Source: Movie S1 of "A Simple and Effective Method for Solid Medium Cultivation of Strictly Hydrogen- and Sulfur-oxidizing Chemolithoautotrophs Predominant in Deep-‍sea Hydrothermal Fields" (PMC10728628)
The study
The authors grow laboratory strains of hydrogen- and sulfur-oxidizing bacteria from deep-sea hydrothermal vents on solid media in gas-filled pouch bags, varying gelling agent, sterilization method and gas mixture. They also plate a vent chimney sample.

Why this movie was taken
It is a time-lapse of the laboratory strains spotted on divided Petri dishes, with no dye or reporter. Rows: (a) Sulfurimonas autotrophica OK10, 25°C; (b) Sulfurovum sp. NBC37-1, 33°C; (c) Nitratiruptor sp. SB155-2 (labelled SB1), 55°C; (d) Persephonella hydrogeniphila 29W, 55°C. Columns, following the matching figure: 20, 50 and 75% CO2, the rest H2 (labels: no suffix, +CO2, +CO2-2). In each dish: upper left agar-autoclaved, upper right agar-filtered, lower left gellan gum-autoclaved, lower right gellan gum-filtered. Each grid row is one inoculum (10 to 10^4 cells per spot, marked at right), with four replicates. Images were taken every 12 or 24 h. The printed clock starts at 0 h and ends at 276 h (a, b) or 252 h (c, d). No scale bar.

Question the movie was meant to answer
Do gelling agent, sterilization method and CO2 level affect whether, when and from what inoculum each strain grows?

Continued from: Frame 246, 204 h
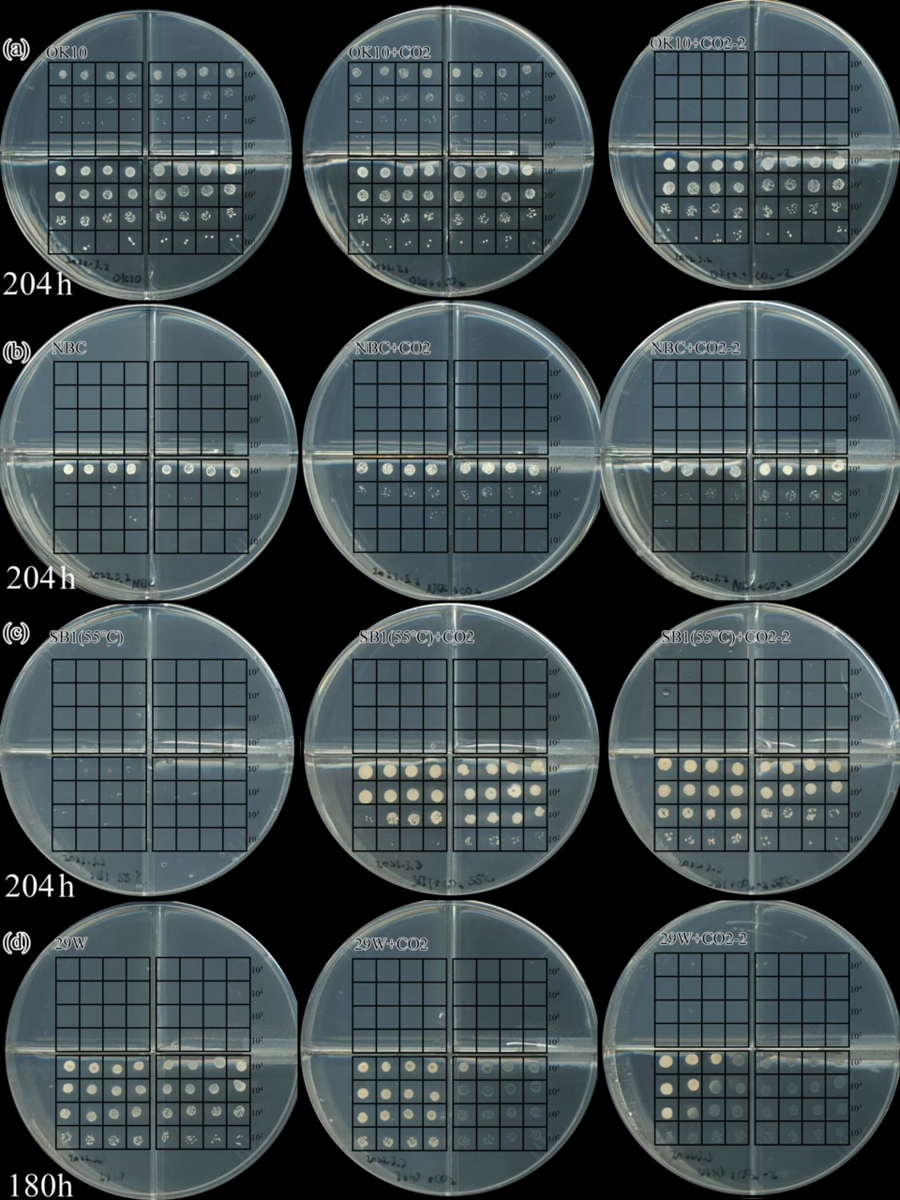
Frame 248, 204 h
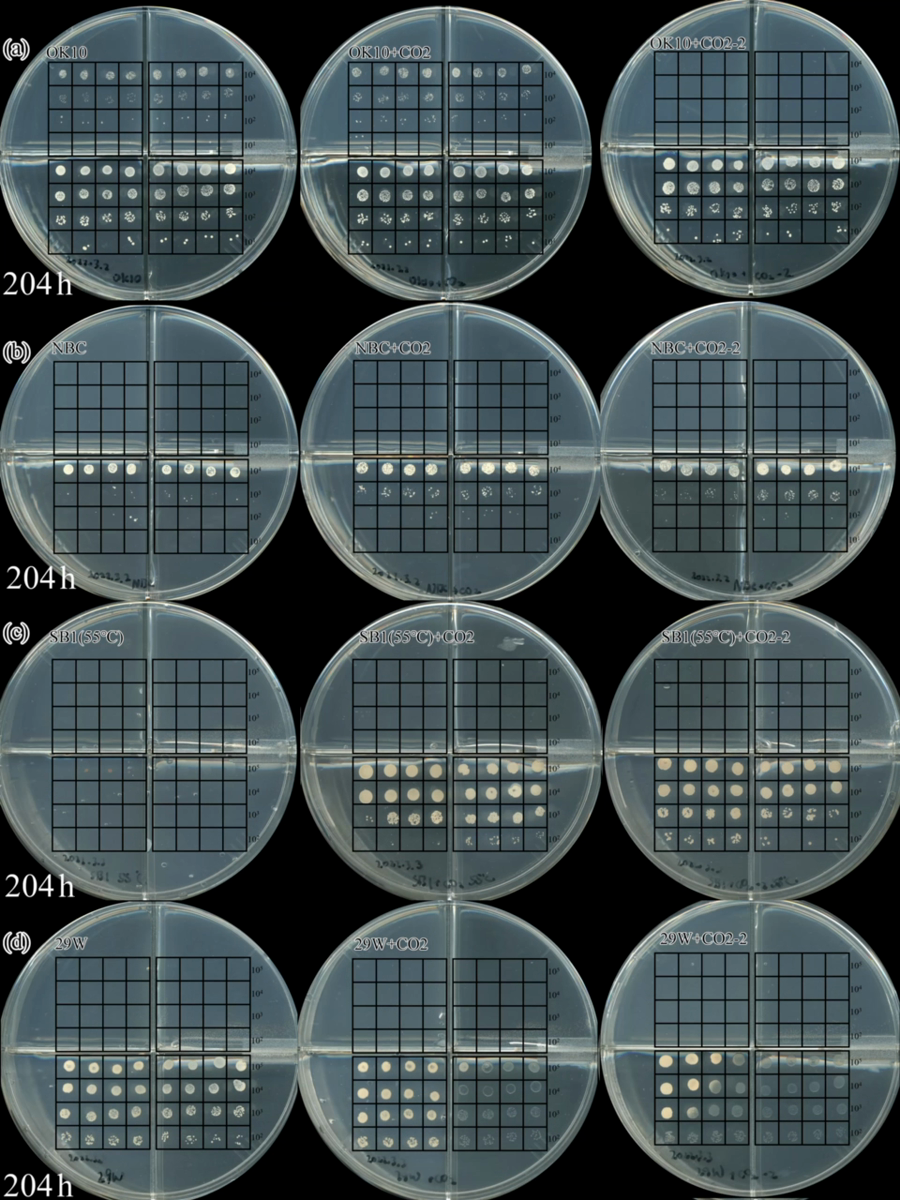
*Persephonella*'s patchy opacity is still advancing at 75% CO2 on autoclaved gellan. The third replicate of the second dilution becomes partly opaque from the side facing the dense spots, and the second replicate of the third dilution brightens, while spots farther in stay thin. This contiguous advance again fits a local gradient, perhaps gel drying or sulfur redeposition, better than growth timed by starting cell number, though regrowth along the gradient remains possible.

*Sulfurovum*'s sparse founders keep building colonies. At 50%, second-dilution clusters brighten and third-dilution points sharpen on both gellans. At 20%, the few points in the second dilution on both gellans, and in the third on autoclaved gellan, become clearer in place, favouring rare founding over gel flecks; poor survival probably limits colony number there.

*Sulfurimonas*'s isolated colonies strengthen slightly on gellan and on 20 and 50% agar, but its 75% agar stays blank. *Nitratiruptor* is nearly unchanged, still without convincing colonies at 20%.

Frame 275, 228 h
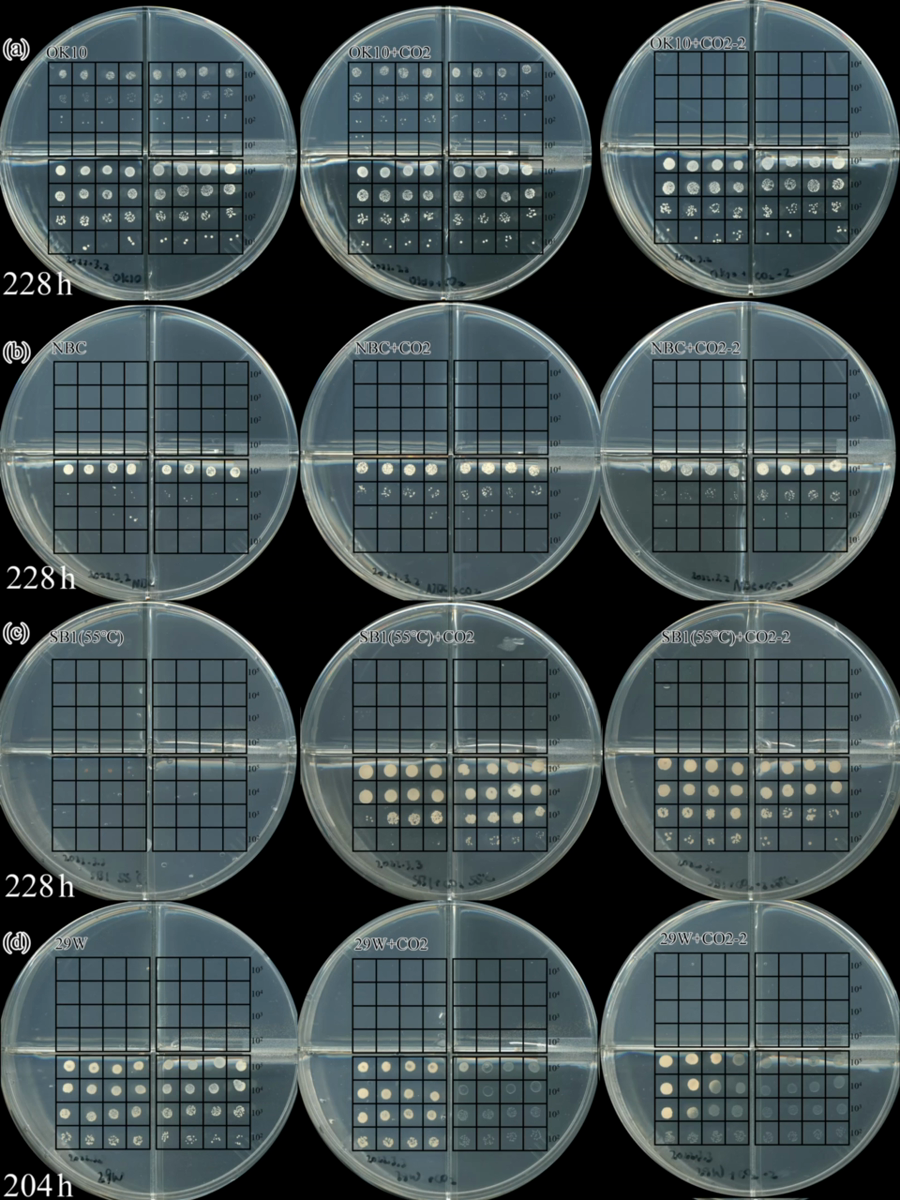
None of the four bacteria visibly changed, and this is probably another gap in observation. *Sulfurimonas*, *Sulfurovum* and *Nitratiruptor* are now labelled 228 h, but their lawns and isolated colonies match the 204 h view, and *Persephonella* is still labelled 204 h. The match gives no new evidence for growth limits, including *Sulfurimonas*'s blank agar at 75% CO2 and *Nitratiruptor*'s failure at 20%.

The repeated view does show where *Sulfurovum* founds colonies at 20% CO2. Small points lie in most second-dilution squares on filtered as well as autoclaved gellan, so rare founding there is not tied to one sterilization method. On autoclaved gellan, the clearest points sit in a third-dilution square and look at least as strong as those in the second. A crowd requirement would predict the reverse, so chance survival of individual cells, perhaps with less competition for nutrients, fits better.

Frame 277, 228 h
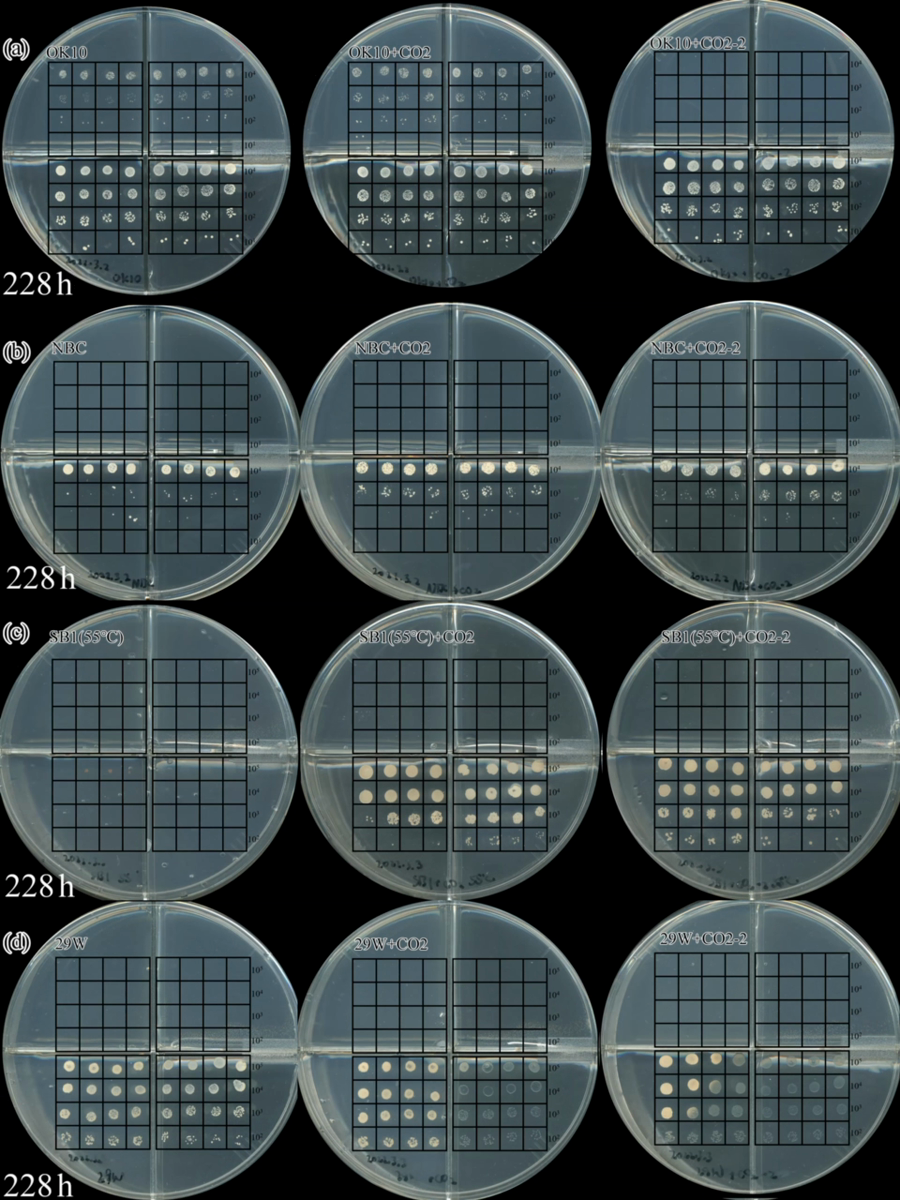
*Sulfurovum* is still the most active population, with established founders enlarging on gellan. At 50% CO2, its densest lawns grow brighter and second-dilution clusters more opaque, and the few third-dilution colonies sharpen in place. At 20%, the rare second- and third-dilution colonies also strengthen, again favouring poor founding over an inability to grow.

The contrast with agar is now informative. At 50% CO2, the third gellan dilution, with a hundredth of the densest inoculum, had already become visible by 180 h, yet the densest agar spots remain blank even with filtered medium. If agar cells divided at the gellan rate, a surviving fraction near 1% should probably have appeared by now. Agar therefore probably kills or arrests nearly all of them, or slows division severely; co-autoclaving cannot be the only cause.

*Sulfurimonas* and *Nitratiruptor* change little, and their respective blocks on 75% agar and at 20% persist. *Persephonella*'s patchy opacity at 75% shows no clear new advance, so its spread is intermittent or too slow to resolve over this interval.

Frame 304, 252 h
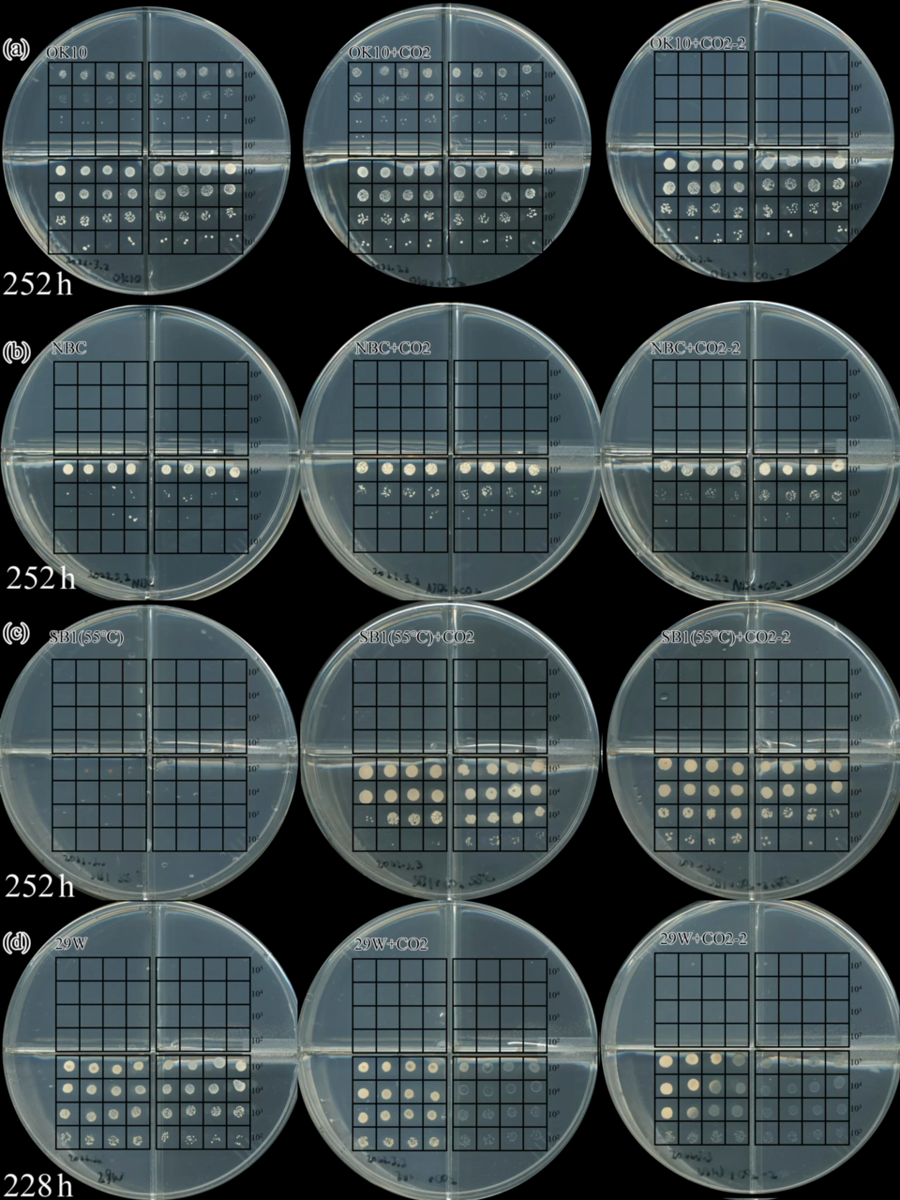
None of the four bacteria visibly grew over this interval. *Sulfurimonas*, *Sulfurovum* and *Nitratiruptor* are now labelled 252 h, but their lawns and separate colonies match the 228 h view, and *Persephonella* is still labelled 228 h. This is probably another carried-over set, so it cannot show that *Sulfurovum*'s enlarging founders have stopped, or that the blank agar and *Nitratiruptor*'s failure at 20% CO2 are permanent.

The repeated view does help explain *Sulfurovum* at 20%, where opaque lawns at the densest inoculum sit directly above a second dilution holding only a few small colonies. That steep drop could suggest that crowded cells protect one another. However, tenfold more founders would mean perhaps tens of colonies per drop, probably enough to merge into a continuous lawn after days of growth. Low survival of individual cells could therefore explain both rows without cooperation, although some benefit from crowding cannot be excluded.

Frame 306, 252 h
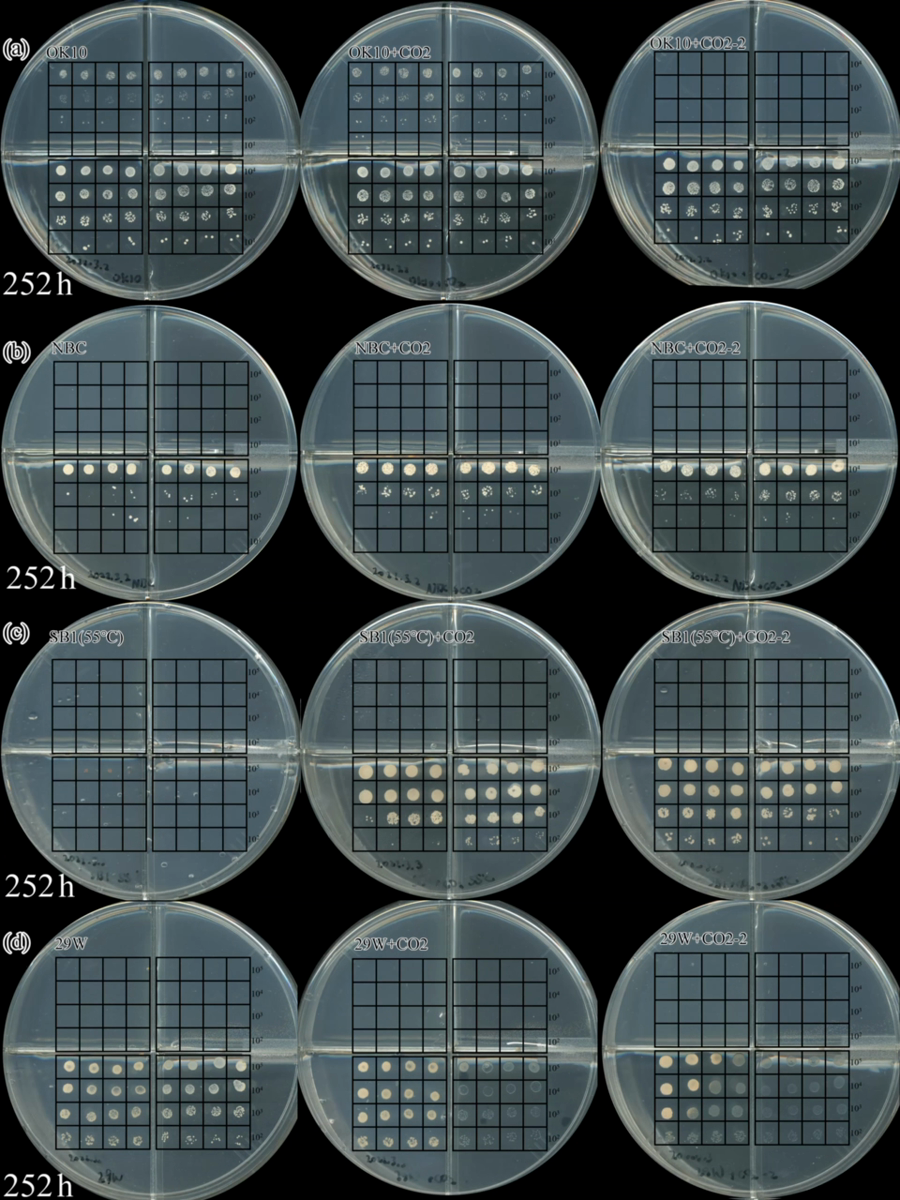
*Persephonella* shows the clearest new change, and it is a loss. At 20% CO2 on autoclaved gellan, three of its four second-dilution lawns hollow out, their centres now scattering only about 60–80% as much light as their rims, after staying even until 204–228 h. Crowded cells at the centre may be starving and lysing, or stored material may be dissolving. At 75% the partly opaque spots at the edge of the dense patch dim slightly, so that patch has stopped spreading. Agar stays blank.

*Sulfurovum* is still adding biomass to established colonies rather than founding many new ones. At 50% CO2, second-dilution clusters gain as much as in the previous day, third-dilution points sharpen in place, and at 20 and 75% the sparse colonies also strengthen, so growth is not yet clearly slowing.

The dilution pattern now suggests how many cells succeed. At 50%, third-dilution squares hold none to about three colonies from nominally 100 cells, so one or two percent found colonies. The next dilution would then be mostly empty by chance, as seen, without any crowd requirement. *Sulfurimonas* gets up to several colonies from nominally ten cells on gellan, so its founding efficiency is probably at least tenfold higher. It remains blocked on 75% agar, and *Nitratiruptor* still lacks colonies at 20%.

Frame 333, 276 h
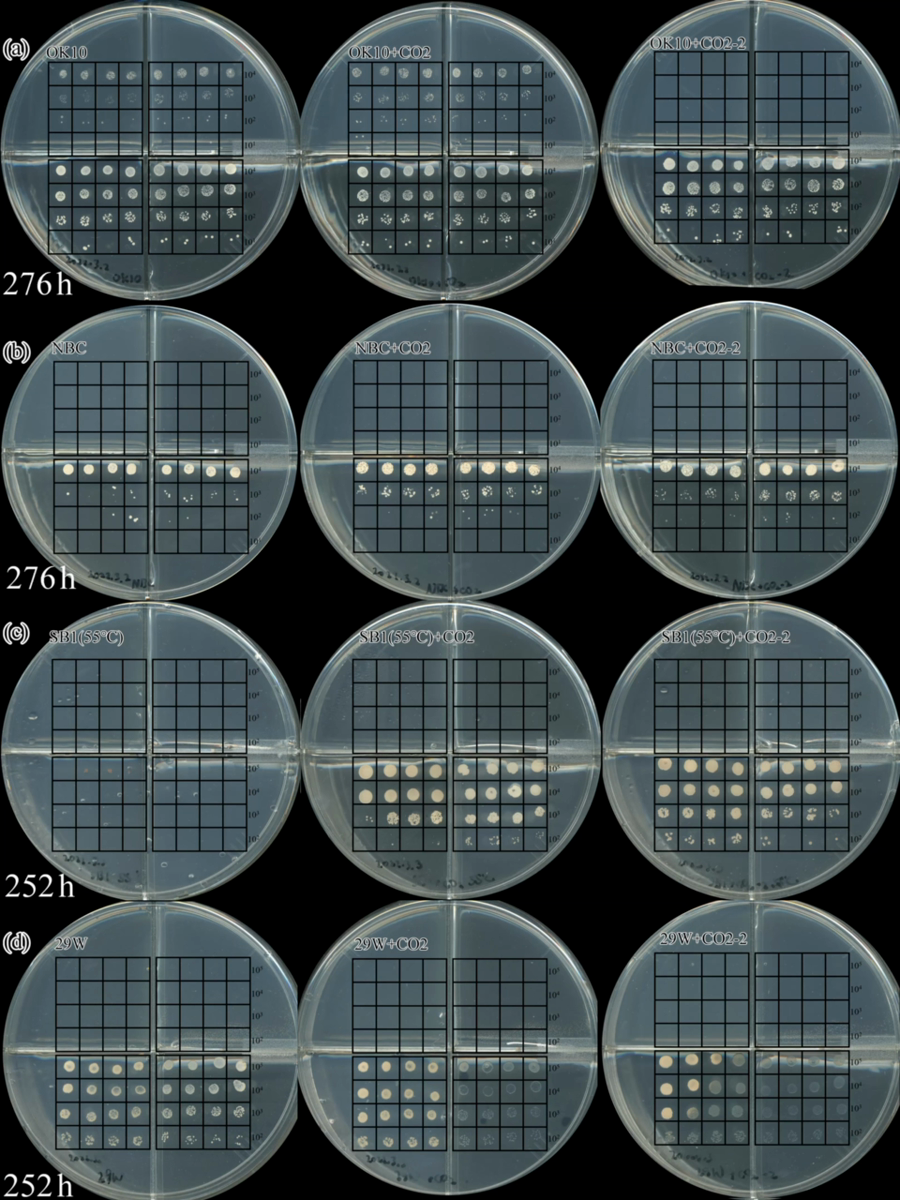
None of the four bacteria visibly changed. *Sulfurimonas* and *Sulfurovum* are now labelled 276 h, but their lawns and colonies match the 252 h view, so this is probably a relabelled photograph again and cannot show that growth has ended. *Nitratiruptor* and *Persephonella* keep their final 252 h label.

The repeated view helps separate agar's effects on *Sulfurimonas*. At 20 and 50% CO2, its third agar dilution holds a few points from nominally about 100 cells, a yield similar to the fourth gellan dilution from about ten. Agar therefore probably cuts founding roughly tenfold. Its agar colonies and lawns also stay thinner than those on gellan, so survivors probably start later or divide more slowly too.

*Nitratiruptor*'s failure at 20% has outlasted its growth at higher CO2 by days, and its faint early films faded, so a short lag is unlikely. In liquid, *Nitratiruptor* strains are routinely grown under 80% H2 and 20% CO2 (PMC9723563), so a simple CO2 requirement is doubtful. A pH effect on the gel, or a fault in this single dish, is possible; CO2 and H2 vary together, so the movie cannot separate these causes.

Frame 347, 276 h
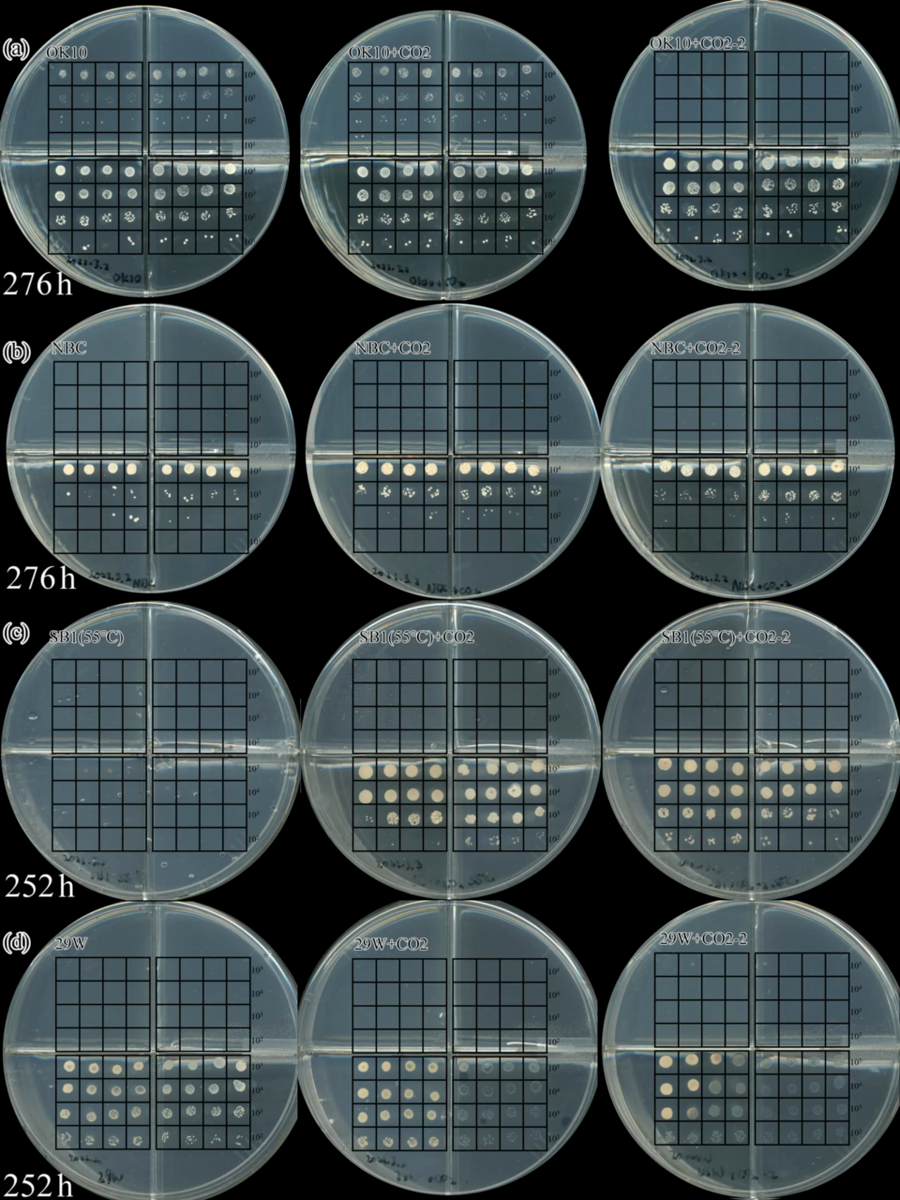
*Sulfurovum* is still growing at the last view while *Sulfurimonas* has nearly stopped. Unlike the earlier standstills, this comparison rests on fresh photographs. *Sulfurovum*'s second-dilution colonies enlarge in all three gases, most at 20% CO2, where the area they cover rises by roughly 30–40% on both gellans; with few founders in each square, neighbours probably compete less for nutrients. *Sulfurimonas*'s colonies look a little brighter under this exposure but have hardly widened since about 204 h. Its isolated colonies have slowed along with crowded lawns, so local competition is probably not the only brake. A shared limit, such as dwindling sulfur substrate or oxygen, accumulated acid or drying gel, is possible.

The agar blocks now look stronger. *Sulfurimonas* stays blank on 75% CO2 agar more than 200 h after its densest agar spots appeared at 20%, and *Sulfurovum* stays blank on agar in every gas. Filtering rescues neither, so heat-made inhibitors cannot be the whole cause. Survival of dormant cells remains untested.

*Nitratiruptor* and *Persephonella* keep their final 252 h images, adding nothing new.

